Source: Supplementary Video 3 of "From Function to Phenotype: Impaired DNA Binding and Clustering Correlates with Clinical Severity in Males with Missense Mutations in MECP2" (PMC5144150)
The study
The authors express human MeCP2 carrying missense mutations found in patients, mostly in its methyl-CpG-binding domain, in C2C12 mouse myoblasts. They compare how wild-type and mutant proteins bind and organise chromatin, and relate this to clinical features in males.

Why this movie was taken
It is one of a set of live-cell FRAP (fluorescence recovery after photobleaching) recordings, one per protein. By file order and supplement list, this one is the P152R mutant (proline 152 to arginine); no label in the frames confirms it. Green is transiently transfected MeCP2_E1 fused to GFP; the bright green spots are chromocenters (clustered heterochromatin). Single confocal view, 512 x 512 pixels, 37 °C, 5% CO2. Stated protocol: 25 pre-bleach frames, a 200 µs bleach at a chromocenter with a 405 nm laser, then at least 200 equally spaced post-bleach frames. The file has 300 frames. A figure legend gives about 109 ms per frame, but it is unsure whether this applies here. No clock or scale bar; bleached spot not specified.

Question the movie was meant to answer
How does the fluorescence of this MeCP2 mutant at a chromocenter behave after photobleaching, and over what time?

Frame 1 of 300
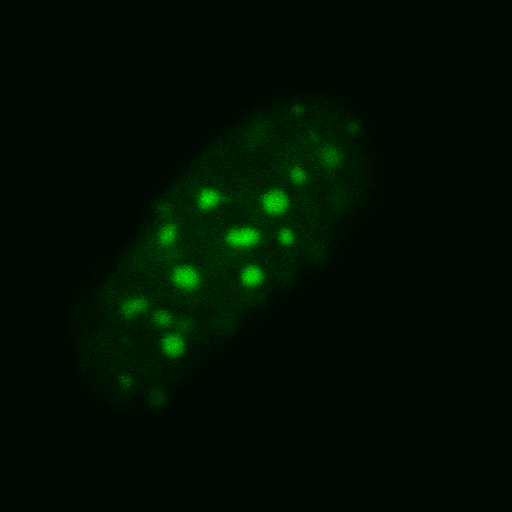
The nucleus of one C2C12 mouse myoblast holds its MeCP2-GFP, presumably the P152R mutant, in a pre-bleach distribution, with much of the protein concentrated on chromocenters. These are clusters of pericentric heterochromatin from several chromosomes, built on major satellite repeats rich in methylated CpG. MeCP2 normally docks there through its methyl-CpG-binding domain, helped by other DNA-contacting regions, and can draw heterochromatin together. Proline 152 lies within that domain, so swapping it for a bulky, charged arginine could weaken binding.

About a dozen well-defined chromocenters, round to elongated, stand out against a faint nucleoplasm that reveals the oval nucleus. The mutant therefore still accumulates on heterochromatin, at least when overexpressed, while a dilute pool remains outside it; the dimmest foci probably lie partly out of the focal plane. The elongated chromocenter near the centre could be two touching clusters, but one frame cannot show fusion.

A steady pattern can hide constant exchange, as molecules unbind, diffuse and rebind. Bleaching will irreversibly darken GFP at one chromocenter without removing the protein, so fluorescence can return only as unbleached molecules replace bleached ones. The speed will reflect diffusion and binding; the extent will reflect the exchangeable fraction. No chromocenter yet shows an obvious bleached gap.

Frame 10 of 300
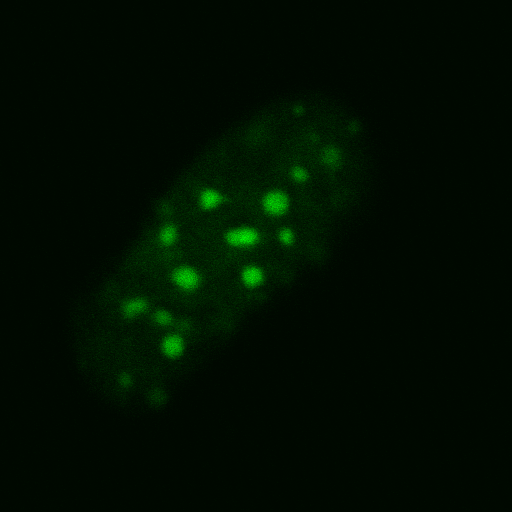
The mutant MeCP2 stays at a steady state: every chromocenter keeps its place, outline and relative brightness against the faint nucleoplasm, and none has been bleached yet, as expected within the stated 25 pre-bleach frames. If the 109 ms interval applies, this covers about one second.

Arrivals and departures at each chromocenter must therefore nearly balance, although this could mean either fast exchange or hardly any. The chromocenters themselves barely move, probably because these large blocks of compacted chromatin are held by the chromosomes they belong to. That stability matters for the measurement, since a later drop at one chromocenter could then be assigned to bleaching rather than to its drifting out of focus.

The GFP signal of the whole nucleus does fall by about 8% over the first two or three frames and then holds level. A rapid early loss that stops is what GFP shows in other work when imaging drives part of it into a reversible dark state (PMC4169462), so some mutant MeCP2 probably now carries GFP that is dark but not destroyed. The elongated central chromocenter, the brightest of all, remains one body, but this is too short to tell whether it is two touching clusters.

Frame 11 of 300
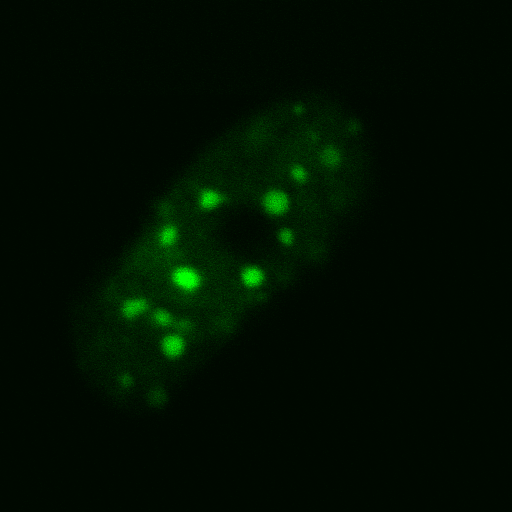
The laser has now bleached the GFP on the elongated central chromocenter, so its MeCP2 loses about 98% of its signal within one frame while neighbouring chromocenters keep their places. A loss this abrupt and local fits photobleaching, not heterochromatin coming apart or protein unbinding; the chromocenter and its dark MeCP2 are presumably still there. Bleaching came after ten frames, earlier than the stated 25.

The dark zone is nearly twice as wide as the chromocenter is long, and the small chromocenter beside it dims by about 14%. The beam probably reached past its target, and freely diffusing molecules passing through it may have bleached too. Fresh mutant protein must therefore first cross this depleted surround.

Elsewhere the MeCP2-GFP brightens far beyond normal fluctuation. Most of the nucleus gains roughly a tenth or more, while the half toward the lower pole gains more: about 55% on its largest chromocenter and 30 to 50% on others there. Protein cannot shift that far in one frame, and the signal summed over the whole nucleus rises by 13% despite the bleach. The violet pulse has probably switched dark GFP back on, most strongly in that half. The cell therefore carries two marked pools, one darkened and one brightened. No recovery is visible yet, so this frame supplies the starting point.

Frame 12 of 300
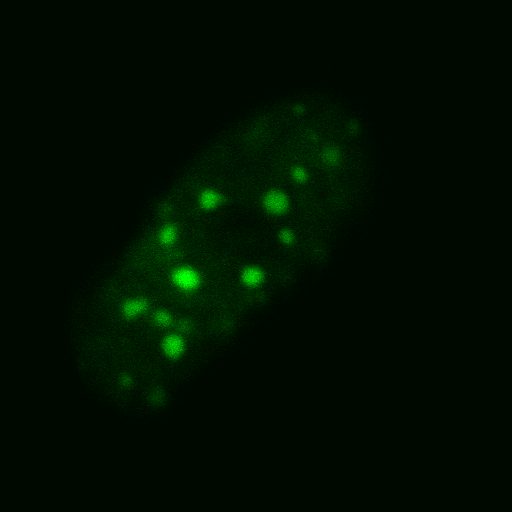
The freely diffusing mutant MeCP2 is already mixing back into the bleached region: the sharp dark hole around the central chromocenter has become shallower and blurred in a single frame, about 0.1 s if the 109 ms interval applies. Nucleoplasm at its middle rises from about 20 to 35% of its earlier level, while nucleoplasm at its margin darkens, as expected if unbleached molecules move in and bleached ones spread out. Some reversible recovery of GFP itself could add to this.

The chromocenter has scarcely reappeared: it holds only about 7% of its earlier signal and barely exceeds the space around it. The mobile pool thus refills the space faster than fluorescent protein accumulates on the heterochromatin. This suggests that binding, rather than simple diffusion alone, slows recovery there: bleached molecules still occupy sites and must leave before fluorescent ones can replace them.

Other chromocenters keep their positions and shapes. Part of the violet-light gain lasts only one frame, since the nucleus as a whole loses about 10% and the upper chromocenters return to roughly their earlier level or below. The rest persists: the large chromocenter in the lower half is still nearly 50% brighter than before, so its GFP has changed state more durably.

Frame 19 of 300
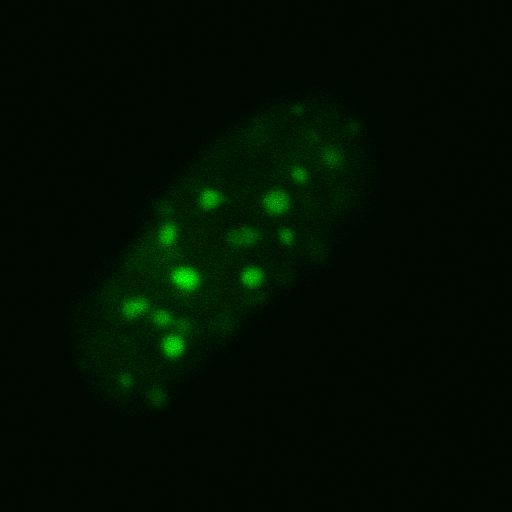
Fluorescent mutant MeCP2 is now reloading onto the bleached chromocenter, as bleached molecules let go and unbleached ones bind the sites they free. The chromocenter emerges faintly by frame 13, two frames after the bleached image, and brightens steadily to nearly 40% of its earlier signal by frame 19, roughly 0.9 s after it if the 109 ms interval applies. It is still clearly dimmer than most of its well-focused neighbours, so exchange is under way but incomplete.

The chromocenter returns in its old place with its elongated outline, which supports the earlier inference that its heterochromatin survived the bleach. Signal rises along its whole length, the edge leading the middle only slightly and no bright rim advancing inward. Mutant molecules therefore probably reach the interior readily, with binding turnover setting much of the pace. Some reversible GFP recovery could also contribute.

The nucleoplasm has not yet evened out. The sharp hole has become a broad, shallow deficit, with the space around the chromocenter at some 60 to 75% of its earlier level. The nearest unbleached chromocenters fade over the same frames, most to about 80 to 90% of their earlier signal, probably as bleached molecules from the centre dock on them. The large brightened chromocenter in the lower half also falls, so its bright molecules are probably leaving too.

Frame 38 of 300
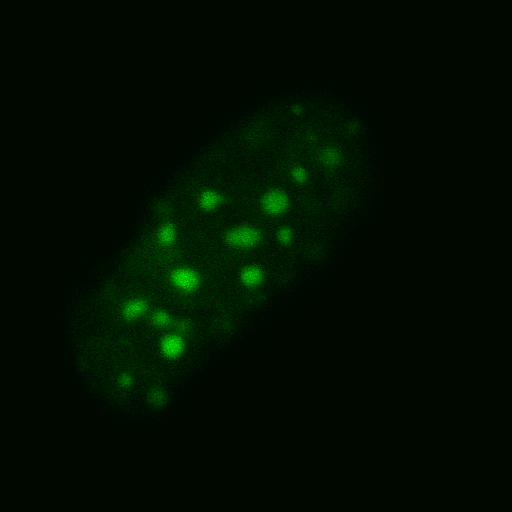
Most of the MeCP2 on the bleached chromocenter has probably now been exchanged: its GFP signal climbs clearly between frames 19 and 29, then gains more slowly, reaching about two thirds of its earlier level by frame 38, 2.9 s after the bleach if the 109 ms interval applies. Its nearest neighbours stand at only about 75 to 85% of theirs, so the remaining gap is small. Such slowing is expected as fewer bleached molecules remain to be replaced.

A large, stably bound fraction now looks unlikely, so this presumed P152R protein probably holds heterochromatin through brief, repeated contacts. In other C2C12 work, P152R also exchanged several times faster than wild type (PMC11540922), so weakened binding is plausible, but this movie has no wild-type control.

The brightened pool exchanges as well. The large chromocenter in the lower half drops from a third above its earlier level to about a tenth above it, while a small one at the lower pole keeps gaining, probably as bright molecules leave one site and rebind further along the nucleus.

The chromocenters otherwise keep their arrangement. The bleached one, however, already covers about a quarter more area than before the pulse, while most neighbours have barely changed size. The laser may have loosened its heterochromatin.

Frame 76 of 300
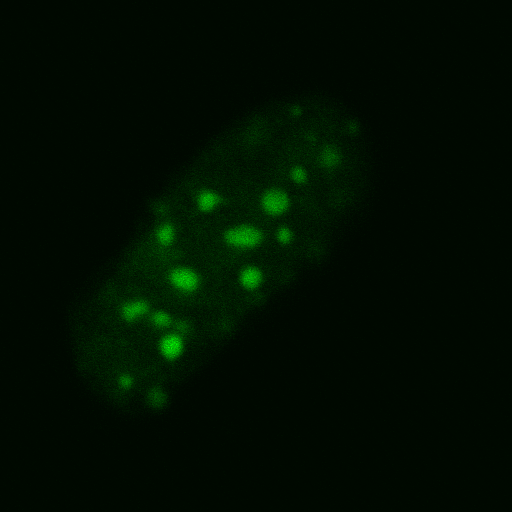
The bleached chromocenter reaches balance with its surroundings: its MeCP2-GFP gains a little more up to about frame 51, then stays nearly flat to frame 76, roughly 7 s after the bleach at 109 ms per frame. Mutant molecules presumably still come and go, but the incoming and outgoing pools now carry almost the same share of bleached GFP, so exchange no longer shows.

Its brightness levels off at about 70% of the earlier value, yet this understates the return of protein, because the chromocenter has spread to about a third more area. Summed over its whole body, the signal is close to 90% of its earlier level, as high as that of the nearest unbleached chromocenters, which have themselves fallen to about 80 to 90%. Exchange is therefore nearly complete, with little room for a stably bound fraction.

The nucleus as a whole has not mixed. Several lower chromocenters remain brighter than before the pulse, the upper ones dimmer, so MeCP2 exchanges locally within seconds but probably crosses the nucleus much more slowly, slowed by repeated binding. The large lower chromocenter has lost its extra brightness, mainly through such exchange. The chromocenters shift only slightly.

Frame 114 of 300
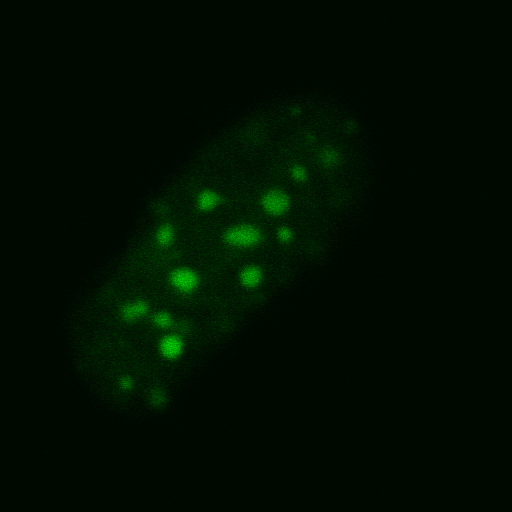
The mutant MeCP2 has reached its new balance, and no further net recovery is visible on the bleached chromocenter. Its signal falls by about 6% up to frame 114, about 11 s after the bleach if the 109 ms interval applies. Several unbleached chromocenters lose a similar share over the same period, as does the nucleus as a whole, which fits slow bleaching by imaging, perhaps with a small focus change, better than selective loss of protein from one block of heterochromatin.

A slow-exchanging population would have kept lifting the bleached chromocenter relative to its neighbours. No such gain is obvious, so any remaining stable fraction is probably small. The bright round chromocenter toward the lower nuclear pole now outshines the bleached one, although the bleached one was the brighter of the two at the start. Part of that difference is not missing recovery: the round chromocenter still carries GFP brightened around the time of the pulse, and remains about a fifth above its own earlier level.

The chromocenters keep their arrangement, and the elongated one shows no sign of splitting or further merging.

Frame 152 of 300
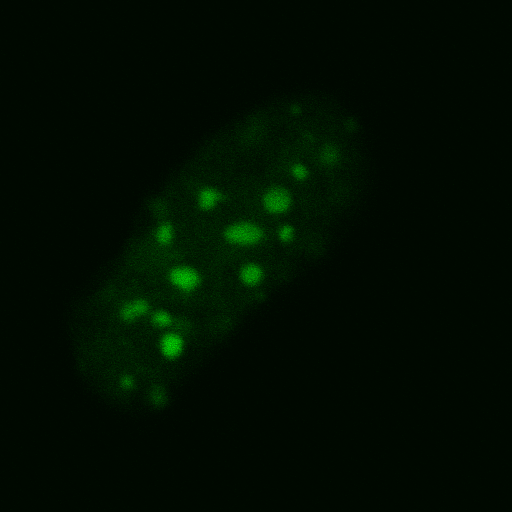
The mutant MeCP2 holds its new balance: the bleached chromocenter shows no further gain up to frame 152, about 15 s after the bleach if the 109 ms interval applies, and its brightness relative to its nearest neighbours is essentially unchanged. This longer plateau strengthens the case against a sizeable population exchanging over several seconds. A small or much slower fraction could still escape notice.

Fading continues. The bleached chromocenter loses about another 7%, and unbleached ones in the upper half and centre lose some 5 to 12%, well above frame-to-frame noise. The plateau is therefore a relative one: the bleached chromocenter declines in step with its neighbours. Imaging, perhaps with a slow focus change, is the likely cause, since unbinding from the bleached site alone would have set it apart.

The chromocenters shift slightly, mostly together and in the same direction, which fits a small movement of the whole nucleus or drift of the sample better than independent movement of heterochromatin. Their spacing persists, including the single elongated body, so any continuing MeCP2 turnover leaves the larger chromatin arrangement intact.

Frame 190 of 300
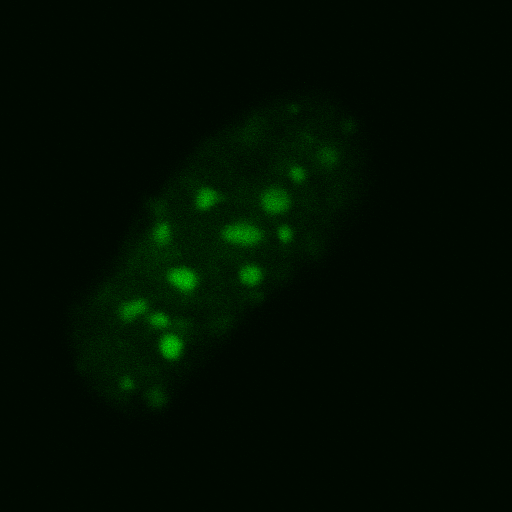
The mutant MeCP2 stays at its plateau: about 19.5 s after the bleach, if the 109 ms interval applies, the bleached chromocenter shows no clear further rise and keeps its rank among its neighbours. At most it and several unbleached chromocenters fade very slightly together, so the loss is probably due to imaging. Nearly all the visible recovery thus came in the first few seconds, and the long flat phase after it shows no sign of a sizeable pool exchanging on a scale of ten seconds or so. It cannot exclude a small fraction bound for much longer.

The chromocenters again shift slightly, mostly in a shared direction, but those in the upper half move sideways a little more than those near the lower pole. A small rotation or flexing of the nucleus could explain this, along with minor local chromatin motion. None merges or splits.

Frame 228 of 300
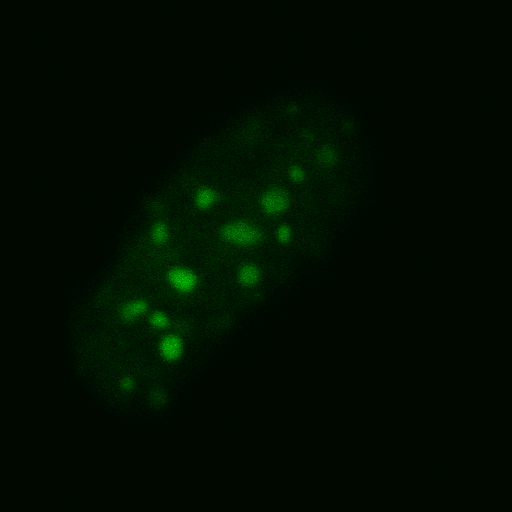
The chromocenters no longer fade evenly. By frame 228, about 24 s after the bleach if the 109 ms interval applies, the bleached elongated chromocenter has dimmed by about 13% since frame 190. Several unbleached ones around it and toward the upper pole lose about 10 to 20%, most of all the one just below it. The bright round chromocenter near the lower pole loses less, about 8%, and only the large one in the lower half holds its signal.

Uniform imaging-induced bleaching should lower them all by a similar share, especially when mutant MeCP2 exchanges within seconds. The nucleus is therefore probably tilting or flexing slightly, carrying part of its central and upper region out of the focal plane. This would also fit the unequal shifts noted earlier, and focus may have contributed to the fading I put down to imaging. Regional loss of MeCP2 binding is possible but less likely.

The late dip is thus poor evidence that recovery has reversed, because the bleached chromocenter keeps its level relative to its nearest neighbours. No chromocenter merges or splits.

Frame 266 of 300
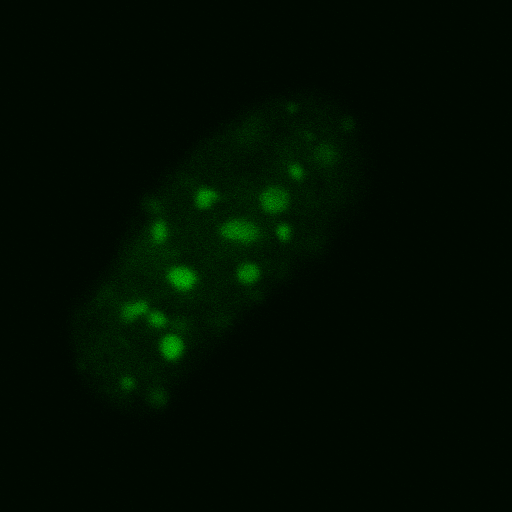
The mutant MeCP2 stays near its plateau. About 28 s after the bleach, if the 109 ms interval applies, the bleached chromocenter shows no clear further gain or loss, and the dimming reported at frame 228 has not obviously deepened. A small tilt or focus change that has since settled would explain this more simply than progressive release of MeCP2 from the upper chromocenters, although the movie cannot rule out a regional change in binding. With recovery confined to the first few seconds, the long flat phase still gives no sign of a sizeable slowly exchanging pool.

The chromocenters drift slightly, mostly together. In the lower half, the small round one and its elongated neighbour end a little closer, with a narrower dim gap. This is probably local chromatin motion or a slight change in the optical section; they remain separate bodies, so it is not evidence that MeCP2 is drawing them into fusion.

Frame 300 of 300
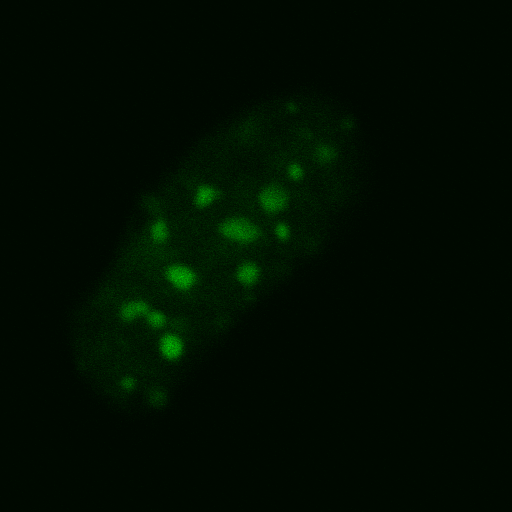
The mutant MeCP2 ends the recording in balance with its surroundings: about 31.5 s after the bleach, if the 109 ms interval applies, the bleached chromocenter has made no further gain and keeps its level relative to its nearest neighbours. In absolute terms it is about 30% dimmer than at its best, some 4 to 6 s after the bleach, but nearby unbleached chromocenters have lost a similar share over that time, so the decline says little about binding.

Over the whole movie, most visible recovery came within about 3 s and little followed after 4 to 5 s. The simplest reading is a largely exchangeable pool that binds heterochromatin briefly and repeatedly. A small, long-lived bound fraction remains possible, and attributing fast turnover to P152R requires comparison with wild type.

Heterochromatin keeps its overall arrangement for half a minute while the MeCP2 on it is replaced within seconds. The close pair in the lower half stays distinguishable as two bodies. The bleached chromocenter keeps its elongated outline but now covers about half as much area again as before the pulse, whereas most unbleached ones have grown only about 5 to 15%. This exceeds what shared focus drift would explain and probably reflects loosening of its chromatin by the laser.

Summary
MeCP2-GFP, presumably P152R, concentrates on chromocenters while exchanging with a dilute nucleoplasmic pool, so its pattern can persist as individual molecules come and go. At frame 11 the laser removed about 98% of the signal from the elongated central chromocenter and darkened its surroundings. The same pulse brightened GFP elsewhere, by up to about 55% in the lower half of the nucleus, probably by switching dark GFP back on. Assuming 109 ms per frame, nucleoplasm at the bleach site began refilling within 0.1 s (frame 12), while the chromocenter stayed almost dark. The chromocenter reappeared faintly by frame 13, reached nearly 40% of its earlier brightness at 0.9 s (frame 19), two thirds at 2.9 s (frame 38) and about 70% by 4.4 s (frame 51). This order suggests that diffusion refills the space first, and that unbinding of bleached molecules then paces reloading. Afterwards it faded by about 30% to the end, in step with its nearest unbleached neighbours, probably from imaging and focus. The chromocenters kept their overall arrangement, but the bleached one widened.

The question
The mutant's fluorescence returns quickly and extensively. Recovery is half complete about 8 frames after the bleach (0.9 s at 109 ms) and levels off by frames 38 to 51. The plateau is about 70% of the earlier peak brightness but nearly 90% of the summed signal, because the chromocenter has widened. Nearby unbleached chromocenters stand at about 80 to 90%, so exchange is nearly complete and binding brief.

The companion wild-type recording behaves differently: relative to the whole nucleus, its bleached chromocenter regains only about a third by frame 300 and fills visibly from the rim. The recordings listed as P152A and P152H are also slow, while those listed as T158M and R111G are fast. This supports weakened binding by P152R in particular, though each is one cell and frame intervals are unconfirmed. In other C2C12 work the half-times were 13 s for P152R, 73 s for wild type and 3.3 s for T158M (PMC11540922). The ranking agrees, but 0.9 s is far shorter than 13 s, so the absolute time needs a confirmed frame interval. Light-switched GFP may also speed or inflate the apparent recovery.

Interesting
First, the bleached chromocenter widens: its area is about a quarter larger by 2 to 3 s, a third larger by 4 to 5 s and half as large again at the end, against about 5 to 15% for most neighbours. The bleached chromocenter also ends larger in all five companion recordings, though drift and a diffuse background make the measure less secure in two of them. The pulse probably loosens heterochromatin, perhaps through DNA damage; confidence in the widening is high, in the cause moderate. An independent DNA label, z-stacks and a DNA-damage marker would test it.

Second, the brightened pool is an unplanned second tracer. The large lower chromocenter loses its extra brightness over about 4 to 5 s while a small lower-pole one gains, yet the upper half never brightens lastingly. MeCP2 seems to exchange locally within seconds but to cross the nucleus slowly; confidence is moderate, because tilt could add to the contrast. Photoactivatable MeCP2 would test it.

Third, the elongated and small round chromocenters in the lower half draw together, their centres ending about 25% closer, mostly after frame 190. Meanwhile the upper chromocenters shift one way and those near the lower pole slightly the other, so the nucleus probably flexes or tilts. The approach is clear, but early clustering, flexing and overlap in depth remain possible. Longer volumetric tracking with a lamina label would separate them.

